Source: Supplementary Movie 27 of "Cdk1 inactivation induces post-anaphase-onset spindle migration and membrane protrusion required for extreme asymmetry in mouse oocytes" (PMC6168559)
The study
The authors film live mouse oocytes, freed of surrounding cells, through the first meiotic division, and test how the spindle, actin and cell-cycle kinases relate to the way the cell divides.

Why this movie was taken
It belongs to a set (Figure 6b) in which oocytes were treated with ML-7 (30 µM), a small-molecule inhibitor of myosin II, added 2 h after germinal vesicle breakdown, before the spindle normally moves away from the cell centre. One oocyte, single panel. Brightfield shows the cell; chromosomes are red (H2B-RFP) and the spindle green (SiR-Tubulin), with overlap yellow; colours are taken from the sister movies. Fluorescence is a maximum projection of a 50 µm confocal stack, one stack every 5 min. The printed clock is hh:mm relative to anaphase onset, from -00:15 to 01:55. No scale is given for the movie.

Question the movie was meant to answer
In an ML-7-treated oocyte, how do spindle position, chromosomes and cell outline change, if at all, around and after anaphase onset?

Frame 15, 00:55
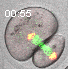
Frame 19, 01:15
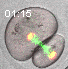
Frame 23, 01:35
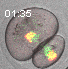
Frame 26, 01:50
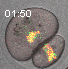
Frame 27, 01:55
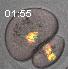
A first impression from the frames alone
Chromosomes in the oversized lobe spread back along leftover central-spindle microtubules toward the cleft within about 15 minutes. Seen: at 01:35 the set sits near the outer cortex, with a SiR-Tubulin tuft reaching toward the cleft. By 01:40 chromosomes enter that tuft, by 01:45 a cluster lies beside the cleft, and by 01:50 to 01:55 chromosomes run from cleft to outer cortex with two clumps. Established: midzone microtubules generally point their plus ends toward the cleft, and mouse oocytes enter meiosis II without interphase. Inference: the leftover half-spindle may serve as the track or seed for meiosis II assembly, with plus-end motors carrying chromosomes back toward the division site. Alternatives are early splitting of the set into two groups, a new spindle that happens to overlap the tuft, or a turning set seen in projection. Recycling an anaphase half-spindle would be a notable assembly route.

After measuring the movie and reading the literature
Oversized polar body chromosomes spread toward division site
In one drug-treated mouse egg cell, the chromosomes in an oversized polar body stretched back toward the division site over a region where bridge microtubules had been; this is most likely the ordinary start of the second meiotic division, and whether the old microtubules guide it is untested.

What is untested comes first: this movie cannot show whether old microtubules survive, which way they point, or which motor acts, and the lobe never shows a clear bipolar spindle.

The movement itself is real, in one oocyte. Until 01:35 the small-lobe chromosome set is about 10 px long, with its nearest edge 7 to 9 px from the cleft. It is 15 px at 01:40 and about 19 px from 01:45, when the inner edge reaches the cleft while the outer edge stays near the cortex. A separate cluster lies beside the cleft at 01:45. Of the chromosome pixels newly occupied at 01:40, 93% lie where the tubulin tuft had been, against 27% expected. Drift and colour bleed-through do not explain it.

Is it special? The large-lobe set loosens at the same time, and sets loosen in 4 of 4 testable sister movies: 26, 28, 31 and 32, with and without inhibitor. In Movie 28 the oocyte-side set goes on to sit in a barrel spindle. Published tracking of normal oocytes describes this sequence: about 40 min to finish meiosis I, about 40 min of compact interkinesis, then individualisation and parallel poleward movement, a few chromosomes reaching 15 µm from centre (PMC6680117). I infer prometaphase II scatter in an oversized polar body, about 75%. It is not higher because the published tracks are of the oocyte side, and Fig 6b at 02:40 still shows a clump in two parts.

Does the old half-spindle act as a track? Evidence is mixed. In the first step, 2 of 8 lobes in four movies follow the tuft clearly (Movie 27 small lobe, Movie 28 oocyte), 4 are near chance and 2, both in untreated Movie 32, avoid it. Starting one frame later, 6 of 8 exceed chance by 1.4 times or more. In Movie 27 the thresholded tuft shrinks from 72 to 44 px as the spread starts, and the innermost chromosomes end beyond its edge. Movie 31 sets do spread into the old midzone region (by eye). Bridge loss is not a general trigger: Movie 28 sets loosen before the bridge parts.

The paper pictures the event in Fig 6b without comment in the passages read; the Supplementary Fig 10 image was not opened. Left as new is a known step seen in one oversized polar body. Photoactivating midzone tubulin before bridge loss would decide whether old polymer takes part.

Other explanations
1. Leftover half-spindle as track or seed (about 25%; compatible with the main reading). Needs polymer-age and polarity tests that cannot be run here. Surrogate: overlap of newly occupied chromosome pixels with the earlier tuft, 8 lobes in 4 movies.
First step from the chosen start frame, observed/expected: Movie 27 small 0.93/0.27, large 0.40/0.36; Movie 26 right 0.32/0.25, left 0.31/0.25; Movie 28 polar body 0.32/0.33, oocyte 0.71/0.38; Movie 32 lower 0.10/0.28, upper 0.02/0.28. So 2 of 8 clearly above, 4 near chance, 2 below.
Starting one frame later: 0.47/0.22, 0.50/0.33, 0.52/0.19, 0.34/0.14, 0.60/0.39, 0.41/0.43, 0.65/0.55, 0.40/0.28: 6 of 8 at least 1.4 times chance. The answer depends on the start frame and old and new polymer cannot be separated. Against also: in Movie 27 the tuft shrinks as the spread starts, and inner chromosomes end beyond its thresholded edge.
2. Degenerating polar body chromatin (about 10%). For: clumps persist at 02:40 with no clear plate. Against: the oocyte-side set loosens simultaneously.
3. Rotation of a compact set in projection (about 7%). Against: area 48 to 89 px, separate cluster at frame 25; 4 of 4 testable sister movies disperse. No depth data, so a part cannot be excluded.
4. Early splitting or anaphase II-like separation (about 5%). For: two-part clump at frame 27 and 02:40. Against: unequal, and joined again at frames 26-27.
5. Crosstalk, drift, focus (under 3%).

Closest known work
PMC6680117 (opened) is nearest: 3D tracking from anaphase I to metaphase II in normal mouse oocytes. Same: compact interkinesis set, then individualisation and parallel poleward scatter at about 80 min, up to 15 µm. Differs: oocyte side only, no drug, and the passages read do not address reuse of the anaphase half-spindle.
PMC4074394 (opened): DMSO-induced 2-cell-like MII oocytes in which each cell could extrude a second polar body after sperm injection. Differs: fixed cells, no MI-to-MII chromosome dynamics.
Left as new: the same step seen in one oversized polar body, with an axis on the old tuft. Searches for MII spindles built from MI spindle remnants and for polar body chromosomes showed no direct mouse report in titles or openings. Reuse of the first spindle in Drosophila oocytes is recalled from memory, not verified.

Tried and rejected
Crosstalk, drift, repeated frames and rotation of a rigid set were checked and found unlikely. The overlap test, run on 8 lobes of 4 movies, does not support a general track rule in the first step (2 of 8 above, 2 below). It uses hand-drawn clefts, chosen start frames and thresholds that differ between movies; pixels are not independent and the null is only distance-matched, so no p value is given. Movie 31 was judged by eye because its lobes are incompletely divided. Movie 1 has 30 min frames and cannot show the step. An earlier wording that the spread begins just as the bridge breaks was dropped as a general claim, since Movie 28 loosens earlier.

